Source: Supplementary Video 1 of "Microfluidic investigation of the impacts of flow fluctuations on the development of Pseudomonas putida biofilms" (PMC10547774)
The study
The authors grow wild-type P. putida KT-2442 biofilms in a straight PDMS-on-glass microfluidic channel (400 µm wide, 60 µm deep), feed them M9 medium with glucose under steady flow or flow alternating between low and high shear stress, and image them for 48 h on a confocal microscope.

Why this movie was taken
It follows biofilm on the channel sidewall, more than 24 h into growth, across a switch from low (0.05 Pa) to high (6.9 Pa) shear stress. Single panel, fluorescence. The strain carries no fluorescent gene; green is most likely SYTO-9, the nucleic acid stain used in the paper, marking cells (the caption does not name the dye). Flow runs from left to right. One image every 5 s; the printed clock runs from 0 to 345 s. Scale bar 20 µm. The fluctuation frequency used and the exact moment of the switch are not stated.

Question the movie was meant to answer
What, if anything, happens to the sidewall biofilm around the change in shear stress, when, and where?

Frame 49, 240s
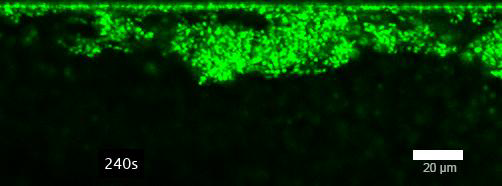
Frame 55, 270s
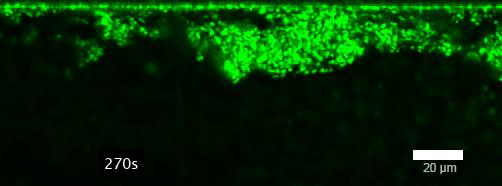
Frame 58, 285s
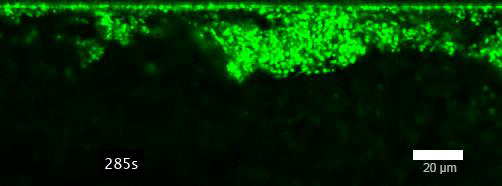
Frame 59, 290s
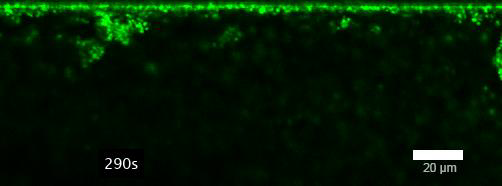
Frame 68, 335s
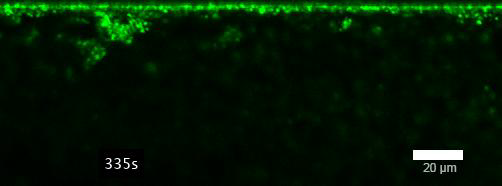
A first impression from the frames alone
The upstream arm springs back and repacks when the colony leaves. Seen: within one 5 s interval the arm's cells move 1-2 µm upstream and slightly toward the wall and become denser and sharper, then stay there to 345 s. The bridge before rupture was only sparse cells and faint haze, yet it evidently carried force. Inference: a nearly cell-free matrix strand acted as a load-bearing tether and part of the arm's strain stayed elastic after more than four minutes of load. The sloughing event acts as a natural release test while flow probably continues.

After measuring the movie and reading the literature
Biofilm remnant jumps back when neighbour tears away
In the one break-off event filmed, as fast flow carried a bacterial clump off the channel wall, the arm of the piece left upstream shifted about 0.4 µm at its base to perhaps 2–3 µm at its tip, mostly back upstream, within 5 seconds, as a stretched material would when let go.

What could not be tested comes first: there is one event in one movie, one optical plane, a stain for nucleic acid only, and no record of flow. Cause and mechanism are therefore inferred.

As the high-shear phase goes on, the cluster that will survive upstream is drawn out toward the large colony beside it. Traced back from 285 s, its distal cells never step upstream in 46 intervals, and the trunk-to-tip distance grows from 28.8 to 42.0 px. The gap between them widens to a dim haze.

Between 285 and 290 s the colony leaves. In the same interval 13 of 16 matched patches of the arm move upstream, about 0.4 µm at the base and 1.3 µm in the middle. The tip appears to move nearly 3 µm, upstream and toward the wall, but chance texture reaches the same match quality in 12.5% of trials, so that figure is soft. None of 14 patches on the left moved, and the wall is steady. The arm stays in its new place to 345 s and looks denser at nearly constant total light. The first reader's observation stands.

The most likely reading is release of a stretched, viscoelastic arm, with part of the deformation kept. A fit to the arm gives 7% shortening and a 4.5° turn. The turn, the downstream shift of its lower edge and newly visible cells mean that tilting out of the plane may supply some or even all of the apparent shortening. A flow drop is unlikely: other pieces moved downstream, not upstream, in that interval, and the pump may take up to 27.5 s to change.

Three things count against a wide claim. The other remnant exposed at the right did not recoil, 0 of 9 patches. A possible smaller recoil of the lower blob at 250-255 s is no larger than the scatter of the controls. The tip did not retrace its path. A cell-free matrix tether is not shown, and the strain need be no older than about 45 s.

The paper reports detachment after the switch; its four figures, Supplementary Fig. 4 and the supplementary text show no recoil. Nearest known is residual recoil of Pseudomonas streamers close to failure when flow is stopped (PMC4997318). Left as new is the setting: a wall remnant unloaded by its neighbour's departure, apparently with flow still on. It is a new case of a known kind, of modest interest. Fast multi-plane imaging with matrix labels would settle what the link is.

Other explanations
1. Tilt or rotation instead of shortening (18% as the whole of the change; likely a contributor). For: 4.5° in-plane rotation, downstream shift of the lower edge, new in-plane cells. A tilt of about 31° out of plane would alone mimic the 14% fall in trunk-to-tip distance (my arithmetic). Against: trunk almost rigid, r 0.98. It would still be a release, but not evidence of stored stretch.
2. Part of the tip torn off and other cells matched in its place (7%). For: outermost tip cell fades over frames 55-58; tip match within reach of chance. Against: base and mid arm shift in the same direction with better matches.
3. Flow drop (4%). For: the lower blob creeps more slowly afterwards (about 0.15 against 0.3 px per frame earlier). Against: in the release interval its patches went 4 of 8 downstream, 1 of 8 upstream, and the right remnant 6 of 9 downstream; pump switching takes up to 27.5 s, shortest phase 5.6 min. Flow was not recorded.
4. Stage or focus jump (1%). Against: 0 of 14 left patches moved, wall unchanged.

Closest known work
Nearest: PMC4997318 (opened, passages). P. fluorescens and P. aeruginosa streamers creep, fail locally, and recoil when flow is stopped at the onset of instability, showing residual elasticity. Same: creep followed by residual recoil close to failure, in Pseudomonas. Differs: unloading by stopping flow, bead tracers, streamers between pillars. Left as new: a wall-attached P. putida remnant shifting back at the moment its neighbour sloughs, with no sign that flow stopped.
PMC4538384 (opened, passages): recoverable large strain in forming streamers, then viscous response; no break-off release.
PMC9544383 (opened, passages): simulation; partial immediate recovery (8-10%) and residual strain after flow is stopped.
PMC11735801 (opened, passages): B. subtilis streamers; no recoil found.
PMC1065161 attempted, not in the open collection; work on tethered staphylococcal clusters and classic creep-recovery work is known to me only from memory, a lead and not a test. The closest prior art may lie there.

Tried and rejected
Dense optical flow gives the same sign for most of the arm but underestimates the large tip shift. Larger template windows gave an ambiguous mid-arm match, (-10,+5) px at r 0.63; smaller windows were used. Drift and focus jump rejected. A chance-match test on unrelated texture weakened the tip value. The lower-blob step at frame 51->52, which I first took as a possible repeat, is not counted because control scatter is as large. The right-hand remnant was tested as a second case and did not recoil.

